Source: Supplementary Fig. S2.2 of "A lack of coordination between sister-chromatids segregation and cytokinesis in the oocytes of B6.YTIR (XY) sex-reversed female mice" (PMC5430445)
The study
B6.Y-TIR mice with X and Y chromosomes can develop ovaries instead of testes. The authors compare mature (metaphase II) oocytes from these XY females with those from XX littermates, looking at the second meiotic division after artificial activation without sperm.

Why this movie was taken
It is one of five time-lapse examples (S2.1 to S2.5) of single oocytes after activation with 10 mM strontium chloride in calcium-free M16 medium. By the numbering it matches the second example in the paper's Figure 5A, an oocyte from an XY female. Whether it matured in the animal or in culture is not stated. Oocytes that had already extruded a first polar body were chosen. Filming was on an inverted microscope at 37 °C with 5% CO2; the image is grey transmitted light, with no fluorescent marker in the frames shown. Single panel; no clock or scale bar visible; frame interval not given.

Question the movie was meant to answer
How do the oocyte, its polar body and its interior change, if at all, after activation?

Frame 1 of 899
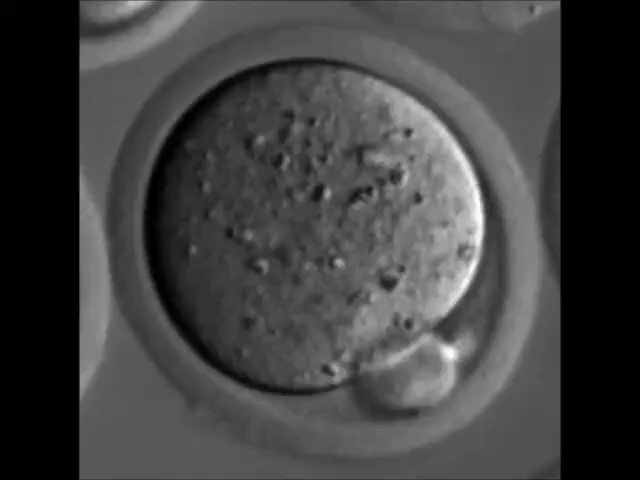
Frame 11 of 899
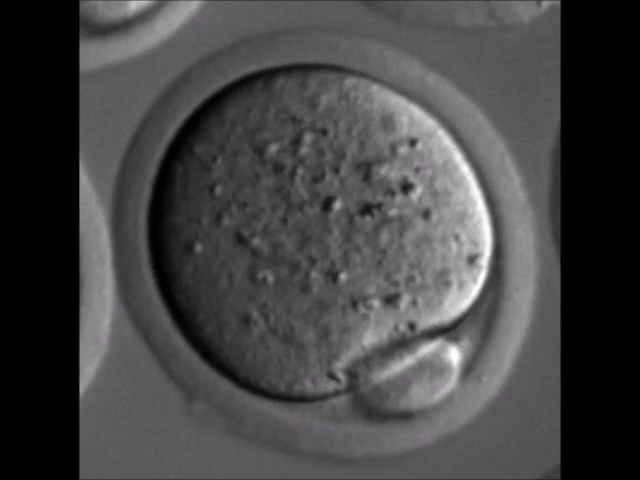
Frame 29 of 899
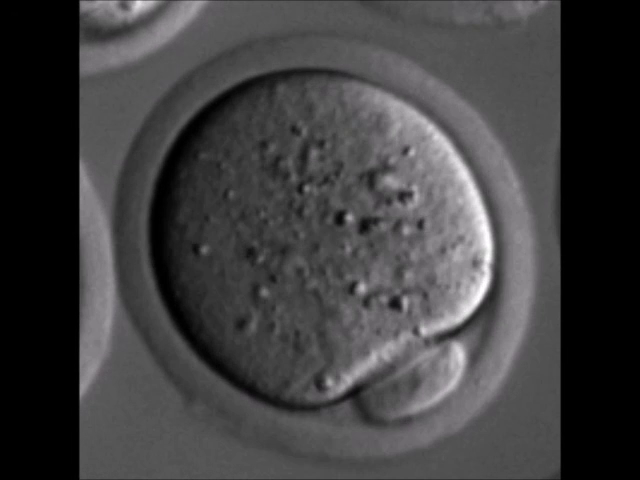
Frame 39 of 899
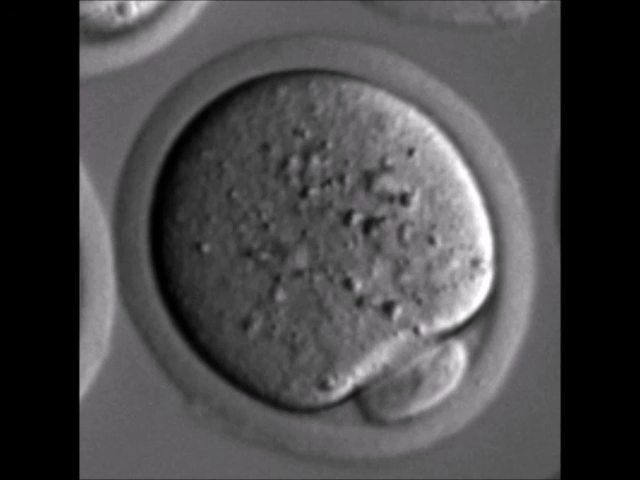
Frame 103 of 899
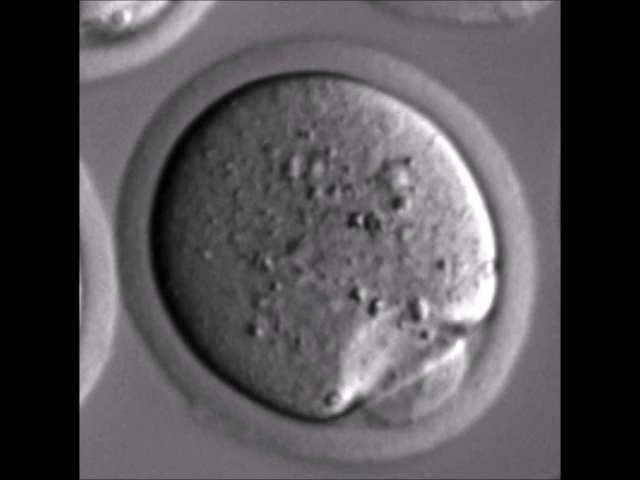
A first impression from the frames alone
The 'midbody-like' bead is probably a granule already present in frame 1, and the furrow closes onto it. Frames: Note 8 suggested that the bead on the new boundary could be a midbody. Followed backwards by eye in the close-ups, a small dark granule sits at nearly the same place in 149, 131, 128, 102-103, 77, 51, 39, 29 and 26, and a similar granule lies slightly farther in at 11 and 1. It hardly moves from about frame 26 while the lobe grows, the inner edge sweeps outward and the opposite crease arrives at it. Established: a midbody forms from the late spindle midzone, so it should not be visible before the furrow. Inference: this weakens the midbody reading and removes one support for near-complete abscission. It also raises the possibility that a cortex-bound granule marks or pins the site where the furrow ends, although chance overlap is possible.

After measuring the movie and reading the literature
"Midbody" bead is an old granule, not furrow marker
In one mouse egg, a dark bead that might have been taken for the scar of a new cell division was already there at the start, and the cell edge that appears to close onto it moves just when the old polar body collapses, as egg edges also do in two other movies.

An activated egg from an XY female shows a dark bead on a boundary beside its first polar body. Is it the midbody of a second-polar-body division? The first reader said it was an older granule, and suggested that a furrow closes onto it. No marker or z-stack exists for this egg, so what the bead is made of cannot be tested here. Its history can.

The movie holds 98 real exposures. The bead is found in 22 of 22 exposures of the stated interval. Forward and backward tracking agree, without an ambiguous link to exposure 20; of 24 dark granules it is the only one to pass that cleanly, and five pass at all. A swap behind the bright edge at exposures 14-16 remains barely possible. The bead drifts about 12 px over the interval, so "hardly moves" is loose, but it shifts only about 0.5 px net while the inner edge moves 27.5 px outward.

The edge movement has another candidate cause. Contrast across the outer rim of the first polar body, away from the egg edge, drops sharply at exposure 14, the same exposure at which the edge begins to jump. The same match appears in S2.1 (XX, exposure 16) and S2.3 (XY, exposure 26): three of three eggs where both could be measured. The jump also returns the edge to within 0-4 px of where it lay at exposure 2. That fits a contact dent relaxing better than a new furrow. Fig. 7 shows a first polar body sitting in such a dent in a fixed egg.

Some measurements go against this. In S2.1 the shift is abrupt on one of four lines and gradual on the rest, overlapping second-polar-body emergence. S2.2 makes a further jump at exposure 65 with no polar-body event. A lens-shaped body remains until about exposure 68, so a shallow lobe or partial furrow is possible. Cause is inferred from timing.

For pinning by the granule there is one bead, and the boundary outlasts it by about 30 exposures. A dark granule at a dent's corner occurs in one of four other activation movies, with no furrow there.

"Present early" excludes only a second-division midbody. First-division midbody material persists beside the polar body in mouse eggs and sits on the outpocket in ascidians. The bead's start inside the egg outline and its likeness to other granules make this unlikely, not impossible.

The paper labels this oocyte as lacking a second polar body and plots first-polar-body degradation. I found neither bead nor edge shift described. This is a useful correction with little new biology.

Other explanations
1. Second-division midbody: about 5-7%. Against: same object in 22 of 22 exposures, including those before the lobe. For: position, and a possible swap behind the bright edge at exposures 14-16.
2. Midbody remnant of the FIRST division: about 10%. Early presence does not exclude it: MKLP1 stays between egg and polar body in metaphase II mouse eggs, and meiotic midbodies are refractile in brightfield. Against: at exposure 0 it lies inside the egg outline with a similar granule 12 px away, its contrast matches the darkest ordinary granules, and it is lost later. Not testable without a marker.
3. Granule pins or marks the furrow end: about 5%. Against: edge shifts at polar-body collapse in 3 of 3 eggs; the boundary outlasts the bead by about 30 exposures. For: bead and edge stay together in exposures 15-37, n = 1.
4. True furrow closure that happens to coincide with polar-body collapse: about 20%. For: persisting lens body. Against: edge returns to its earlier position; the paper lists this egg as without a second polar body.
5. Chance overlap of granule and edge. For: 0.6-0.9 granules with LoG >20 expected in the boundary strip. Against: only 0.1-0.3 with LoG >30, so one this dark is moderately lucky. Compatible with the main reading.
6. Image artefact (repeated frames, drift, notch tip). Rejected: isolated spot away from the edge at exposures 5-13.

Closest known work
Nearest: PMC5430445 (source, opened). Same: first-polar-body degradation, no second polar body. Left as new: only the granule's history in one egg and the edge shift timed to polar-body collapse in 3 eggs.
PMC10654508 (opened, passages): mouse meiotic midbodies persist between egg and polar body at metaphase II, refractile in brightfield. Differs: marker-based; this bead starts inside the egg outline.
PMC7760350 (opened): ascidian PB1 midbody remnant at the PB2 outpocket, visible in brightfield. Differs: at the apex, not the furrow; mouse listed as not tethered.
PMC3179692 (opened, passages): normal mouse PB2 furrowing after SrCl2, unilateral then bilateral furrow. No granule in the passages read.
PMC8448345 (abstract only): spindle rotation and ring closure in mouse eggs.
I found no paper on egg-edge relaxation at polar-body lysis, in seven searches of titles and abstracts.

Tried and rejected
First polar-body brightness regions overlapped or bordered the moving edge, so they were not independent; replaced by outer-rim contrast. Intensity SD in S2.3 missed the visible collapse; rim contrast found it. Inner-margin detection at (400,348) fails after exposure 16 and "inner start of dark" in S2.3 was noise. At exposure 1 the bright-to-dark edge at two of four lines was 17-19.5 px away from its later place, probably another edge picked by the detector; exposures 2-3 were used, and my earlier use of exposure 1 is withdrawn. S2.1 early steps (exposures 1-7) are detector jumps or settling. Companion granule ambiguous at exposures 3-5. The S2.1 corner granule track has steps up to 14 px after exposure 25 and may switch objects. A single drift correction failed because zona and cytoplasm patches disagree. No conversion to minutes or microns.

